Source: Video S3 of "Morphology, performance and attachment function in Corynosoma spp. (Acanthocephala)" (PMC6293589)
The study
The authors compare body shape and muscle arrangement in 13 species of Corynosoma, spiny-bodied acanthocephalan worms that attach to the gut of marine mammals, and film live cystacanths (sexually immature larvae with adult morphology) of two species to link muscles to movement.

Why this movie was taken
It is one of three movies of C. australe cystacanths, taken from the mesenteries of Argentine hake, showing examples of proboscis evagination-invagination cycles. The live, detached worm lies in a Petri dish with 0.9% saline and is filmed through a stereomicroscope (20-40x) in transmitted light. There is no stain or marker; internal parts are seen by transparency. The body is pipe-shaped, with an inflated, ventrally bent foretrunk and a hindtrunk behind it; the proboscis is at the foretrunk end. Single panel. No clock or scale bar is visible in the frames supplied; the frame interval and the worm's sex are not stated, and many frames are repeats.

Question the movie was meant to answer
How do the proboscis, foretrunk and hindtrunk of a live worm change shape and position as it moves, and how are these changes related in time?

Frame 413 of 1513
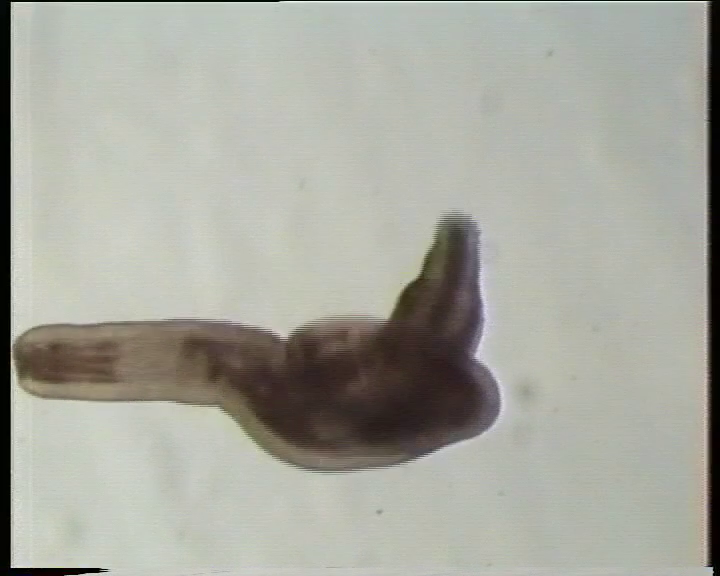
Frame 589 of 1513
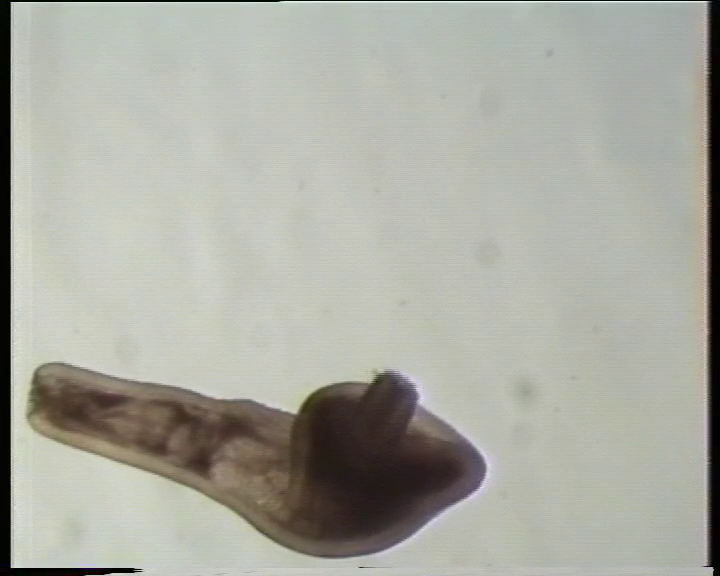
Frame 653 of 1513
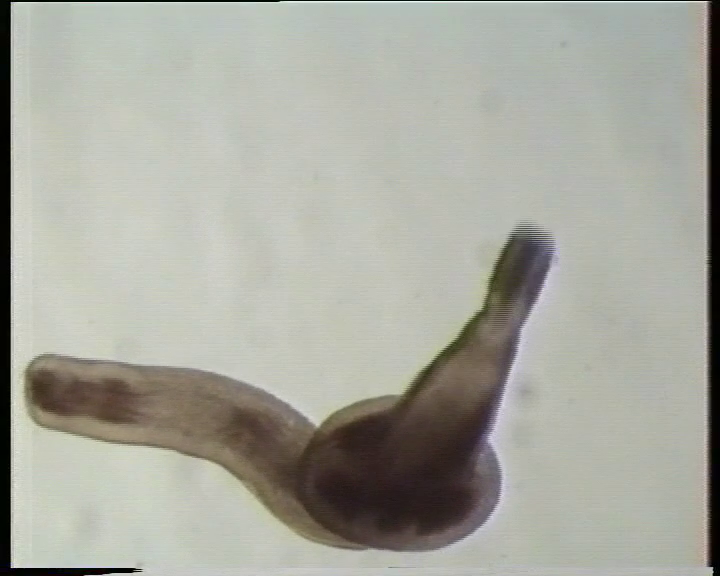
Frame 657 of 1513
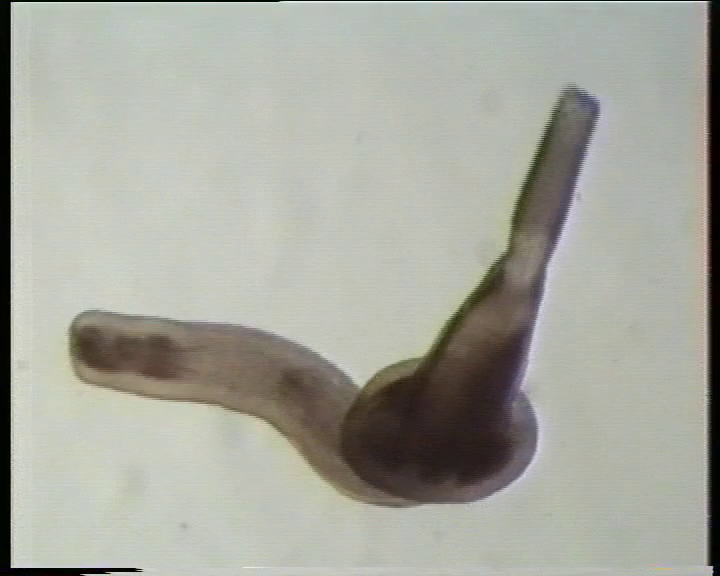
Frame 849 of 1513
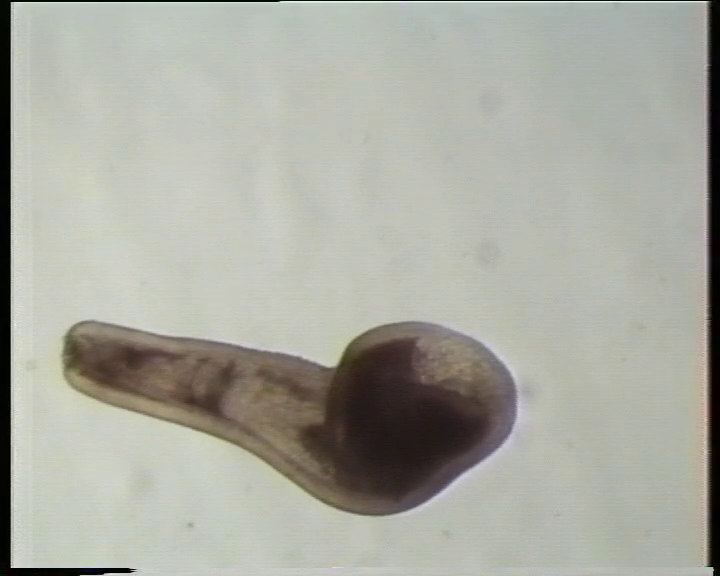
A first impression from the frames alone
The proximal module goes first both ways: cone out before hooks, cone in before hooks. Seen: in cycles 3-5 a dark-cored cone is largely extended before the proboscis rolls out (649-657, 908-917, 1137-1167). In cycles 2-5 the cone sinks into the foretrunk while the hooked cylinder is still out (476-519, 735-778, 951-994, 1210-1253), and only later does the tip invert. Withdrawal is therefore not the reverse of eversion. Inference: muscles that retract the cone are controlled separately from those that invert the proboscis. With hooks embedded, this order would winch the spiny foretrunk against the gut before the hooks let go. It could equally be passive, if cone retraction is simply faster or stronger.

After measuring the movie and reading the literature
Neck withdraws first, hooked proboscis inverts afterwards
In nearly every filmed cycle this spiny-headed worm pushes its neck region out before its hooked proboscis, and pulls the neck back in while the hooks are still out; the source paper and its supplement already describe and explain this order.

What cannot be tested here comes first: no muscle activity, pressure or nerve signal was recorded and the worms are unattached, so the cause of the order, separate control and the pull on the gut remain inference.

Corynosoma holds on with a hooked proboscis and a spiny foretrunk joined by a neck region. The first reader noticed that this region, seen as a dark cone, leads both ways: out before the hooks, and in before the hooks.

The withdrawal order is real. In 5 of 5 cycles that form a cone (four here, one in Video S1) the cone loses half its length before the projecting hooks do, under all four measurement settings: for example 514-517 against 580-583 in cycle 2, and 181-183 against 209-213 in S1. How complete the separation is varies. In cycle 2 the hooks stay out 51-54 frames after the cone is gone; in S1 the strict gap is 2-6 frames, and in cycle 3 one setting reverses it by 3 frames. Images show the cone gone and hooks out in all five, and dark tips show inversion beginning late.

The eversion order is clear in 4 of 6 cycles, with overlap. Cycle 2 is too fast for the sampling. Cycle 1 forms only a collar, so the cone is not obligatory. Video S2 adds nothing, being the same recording turned by 180 degrees, and Video S4 has no proboscis cycle.

The best explanation is three mechanisms: trunk pressure unfolds the neck, receptacle muscle squeezes out the proboscis, and different retractors bring each back. The anatomy is in the paper. A passive difference in speed is not excluded; cycle 2 argues against it, while the short gap in S1 and the changing projection length leave it open.

None of this is new. The paper, which I opened, says that the neck retractors contract once the proboscis is everted and that the proboscis can remain everted or be inverted by its own retractors, citing this movie. Figures 6 and 7 show the sequence. The supplement describes and draws it for Acanthocephalus ranae from Hammond's work, and says that the foretrunk is thereby pulled against the gut wall; the Discussion proposes the same for Corynosoma. Figure 8 concerns another movement. What remains is frame counts and one collar-only cycle, from perhaps a single worm. The finding is real but already explained in its source.

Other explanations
1. Passive order (all retractors commanded together, the cone simply faster or the receptacle slower to lose pressure): about 10-15% as the main cause, not excluded. For: gaps are short in S1 and setting-dependent in cycles 3-4, and the projection is not constant between the two events (0.7-1.6 of the proboscis length across settings). Against: cycle 2 keeps its hooks out 51-54 frames after the cone is gone in all four settings. 2. One muscle set drives both: under 5%, against the anatomy. 3. Projection, focus or splice artefact: under 2%; the cone is seen wrinkling and sinking in side view and another clip repeats it. 4. The proboscis sinks in whole rather than inverting: possible for part of the shortening; dark tip cores indicate some inversion.

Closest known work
PMC6293589 (opened: checks, figures and both PDF supplements): same movies, same order, same muscles, same winching proposal. Left as new: only the frame counts and the collar-only cycle. Hammond's A. ranae work is known only through Data S1 and Figure S1 (originals not opened): same order and function in a worm with an unspined trunk. Other search hits, seen only as titles and openings, were not closer.

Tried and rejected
Counting S2 as a replicate: rejected. My earlier claim that the cylinder keeps near constant length after cone loss in cycles 2-3: withdrawn; projection changes between the two events. My earlier 'delay varies about fourfold' rested on one setting; cycles 3 and 4 are sensitive and one setting gave -3 frames in cycle 3. The earlier eversion figures (58-79% in cycles 2-5) are narrowed: cycle 2 is unresolved and the detection ratio runs from 0.12 to 1.2 across settings. Automatic cone ends at 1282 and S1 211: threshold effects, replaced by first crossings. The 25 px cycle 1 'cone' is a collar. No conversion to seconds, as the frame interval is not stated.

